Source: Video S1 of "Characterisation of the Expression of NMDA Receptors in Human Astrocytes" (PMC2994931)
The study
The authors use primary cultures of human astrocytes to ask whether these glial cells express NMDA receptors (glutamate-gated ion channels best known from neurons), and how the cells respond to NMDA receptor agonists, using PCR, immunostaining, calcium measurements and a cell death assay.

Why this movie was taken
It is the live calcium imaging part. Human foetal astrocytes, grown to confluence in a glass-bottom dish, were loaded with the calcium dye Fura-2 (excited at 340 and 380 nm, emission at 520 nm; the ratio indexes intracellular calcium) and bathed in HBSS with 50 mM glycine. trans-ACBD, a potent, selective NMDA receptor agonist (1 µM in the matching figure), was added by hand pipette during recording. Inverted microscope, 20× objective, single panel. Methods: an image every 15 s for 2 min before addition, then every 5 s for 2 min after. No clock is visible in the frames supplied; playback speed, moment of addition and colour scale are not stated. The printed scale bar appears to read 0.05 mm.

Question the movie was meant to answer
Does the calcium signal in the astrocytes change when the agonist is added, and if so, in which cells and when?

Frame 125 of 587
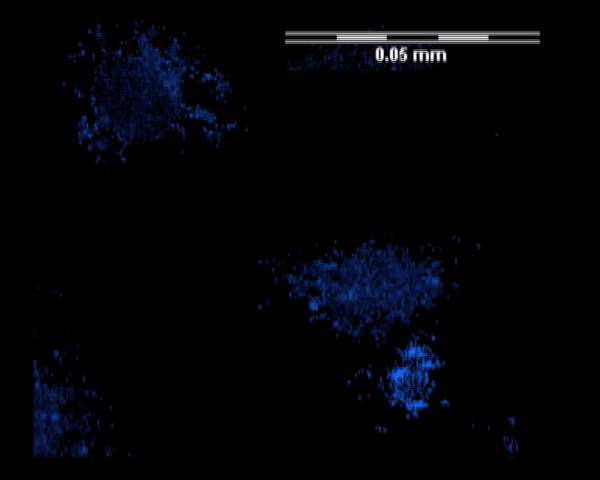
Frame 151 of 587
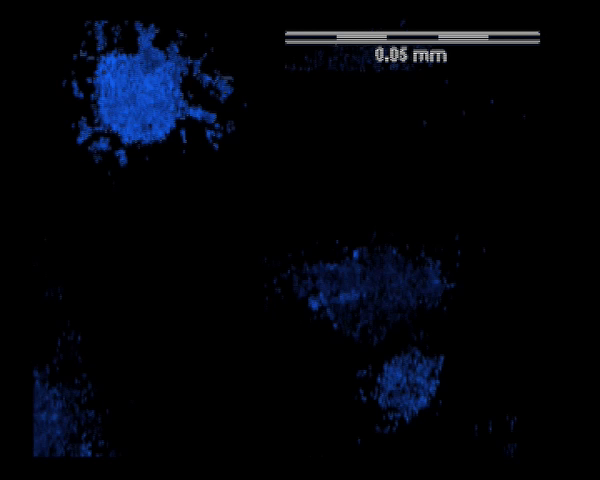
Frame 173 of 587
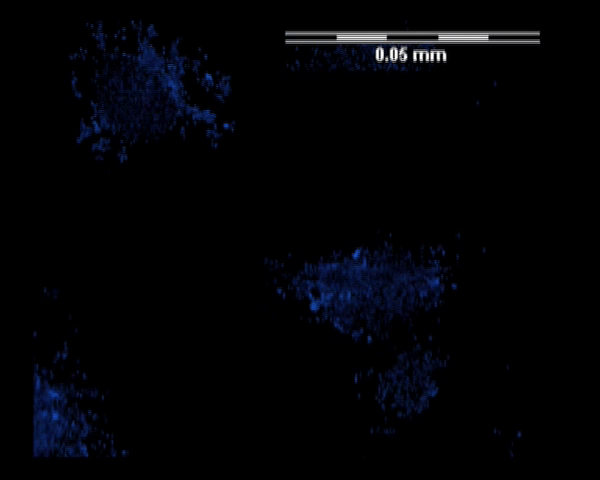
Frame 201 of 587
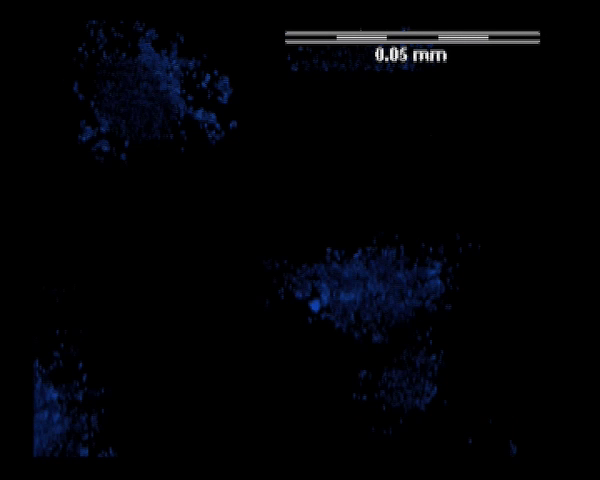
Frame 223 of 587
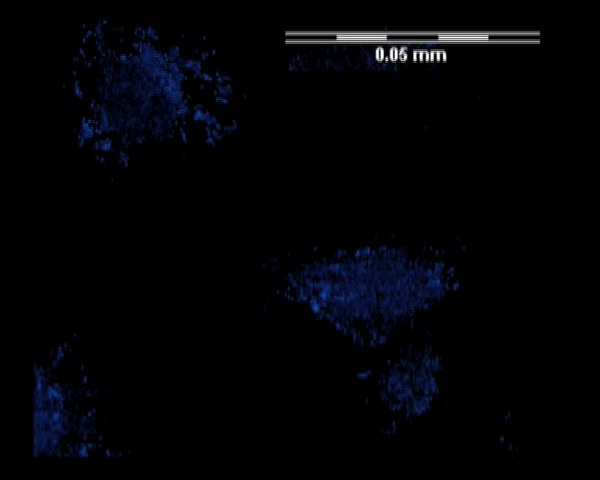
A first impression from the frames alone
The broad cell takes part in the first episode but not in the larger second one. Seen: the broad cell's middle strengthens from about 114 and rises at 139 together with the patchier cell, but it shows no rise at 244–401, when both neighbours have longer and stronger signals. A fixed lack of receptors does not explain why it answered the weaker event. Inference: its ER store or IP3 receptors may have been refractory, coupling may have closed, or the first event had a different trigger (such as fluid shear or ATP) from the second. The notes suggest low sensitivity; a change of state or of stimulus fits the two episodes better.

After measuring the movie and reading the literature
One astrocyte answers once, then stays quiet
In one dish of human astrocytes, one cell of four gave a single brief calcium spike together with two neighbours when the drug was added, but stayed near rest when the same two neighbours lit up again for longer.

What could not be tested comes first. There is one movie, no other recording, no single-cell vehicle trace, no second challenge and no raw ratio. The cause of what follows is therefore open.

What is seen: of four visible cells, three are bright in one image at the drug addition, and two of those three brighten again later. The broad cell is the exception, once. Each of 45 camera images is repeated 12-13 times. Its responding area rests near 43, creeps to 66 over images 7-9, jumps to 183 in image 10 (frame 139), dips to 33-35, then returns to 42. In images 18-31, when the patchy soma reaches 219 and the rounded cell 147, a whole-cell box in the broad cell averages -1% or 5% of its first rise, depending on baseline, with a maximum of 4% or 10%. Some images stand above noise (z up to 4.6), so complete silence is not claimed; a proportionate rise is excluded within this display. The neighbours turn partly black when very bright, and the broad cell does not.

Figure 4 is this movie rotated, with the addition marked before the first spike. The second episode begins about eight images later, nominally 40 s, with no second addition described. It is absent from the figure. Two details work against a purely drug-driven first event: the broad cell's ramp and the rounded cell's activity both begin before the marked addition. The first event was shorter, but not shown to be weaker.

The best reading remains ordinary variety among astrocytes, now at about 45%. I previously held that the neighbours cycle independently. Tested, they rise together over images 16-18 and fall by about image 33, correlation 0.71, which points to something shared between those two cells. That raises two rivals: a mechanical first spike followed by a slower agonist response, and refractoriness of the broad cell. Against the second, the rounded cell also undershot and yet recovered.

The nearest opened paper describes plateau and oscillating responders to one agonist in cultured astrocytes and cites single-peak responses. What remains new is one human cell skipping one later episode. The paper shows the spike but, in the passages read, not the skip; its comment on unresponsive cells concerns the bottom-left one. The practical point is modest: the three-panel figure covers ten seconds and leaves out both earlier activity and a longer second episode in two cells.

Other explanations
1. Different triggers (about 25%): first spike mechanical or ATP-like from pipetting, second a slower agonist effect in cells with more receptor. For: same-image rise in distant cells, dip in the lower-left cell and bar-region noise in image 10; the neighbours share episode two; astrocytes sense shear. Against: the broad ramp in images 7-9 precedes the marked addition; Methods mention an HBSS-only control, but no such single-cell trace is shown. Fixed receptor differences could then account for the skip.

2. Refractoriness (about 20%): empty stores, inactivated IP3 receptors or receptor desensitisation. For: undershoot in images 11-12, then near-rest to the end. Against: 2 of 2 responding neighbours rose again after the same gap, and the rounded cell also undershot (22.7 in image 12) yet recovered; no second challenge.

3. Closed coupling (about 4%). The shared neighbour timing permits a coupled pair but does not show coupling; the broad cell lies beside the rounded one.

4. Spike missed between images (about 4%). The first filled one image only. Against: no comparable ramp or undershoot in images 18-31.

5. Display or illumination artefact (about 2%). Against: the rise is confined to cells and strongest in one rounded part of the broad cell; no blackout later.

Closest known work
PMC10886878 (opened), nearest: cultured cortical astrocytes given an mGluR5 agonist show peak-plateau or oscillatory profiles by cell, and it cites single-peak responses. Same: one agonist, differing temporal responses. Differs: receptor; does not, in the passages read, show one cell skipping a later shared rise. What is left as new is only this one example, in human foetal astrocytes given trans-ACBD.
PMC3342170 (opened): human NT2-derived astrocytes show spontaneous regular oscillations, more with ATP. Differs: no NMDA-agonist sequence.
PMC12858143 (opened): mouse brainstem astrocytes given glutamate increase, do not change, or decrease. Differs: slice, no two-episode contrast.
PMC5864927 (opened): fluid shear evokes non-uniform calcium rises in cultured astrocytes. Differs: controlled shear, no agonist.
PMC9247335, PMC3706728 (seen in search only): spontaneous waves in human hNT astrocytes; a stochastic model.

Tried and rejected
My own claim that the neighbours are out of step in episode two: rejected. My description of the lower-left cell as never responding: narrowed, since it drifts up at the end. Display scaling hiding a proportionate rise: rejected, reference dims about 10%. Blackout in the broad cell: rejected. Drift: 2 px or less in listed images. Reader's weaker first event: not supported in amplitude. Repeated frames: real, so all statistics are per image. Image-10 pixel choice is circular for the first spike's size, so an independent whole-cell box was added; same conclusion. Correlation of the broad centre with the patchy and rounded cells in images 13-33 is -0.33 and -0.19. Eight literature searches.

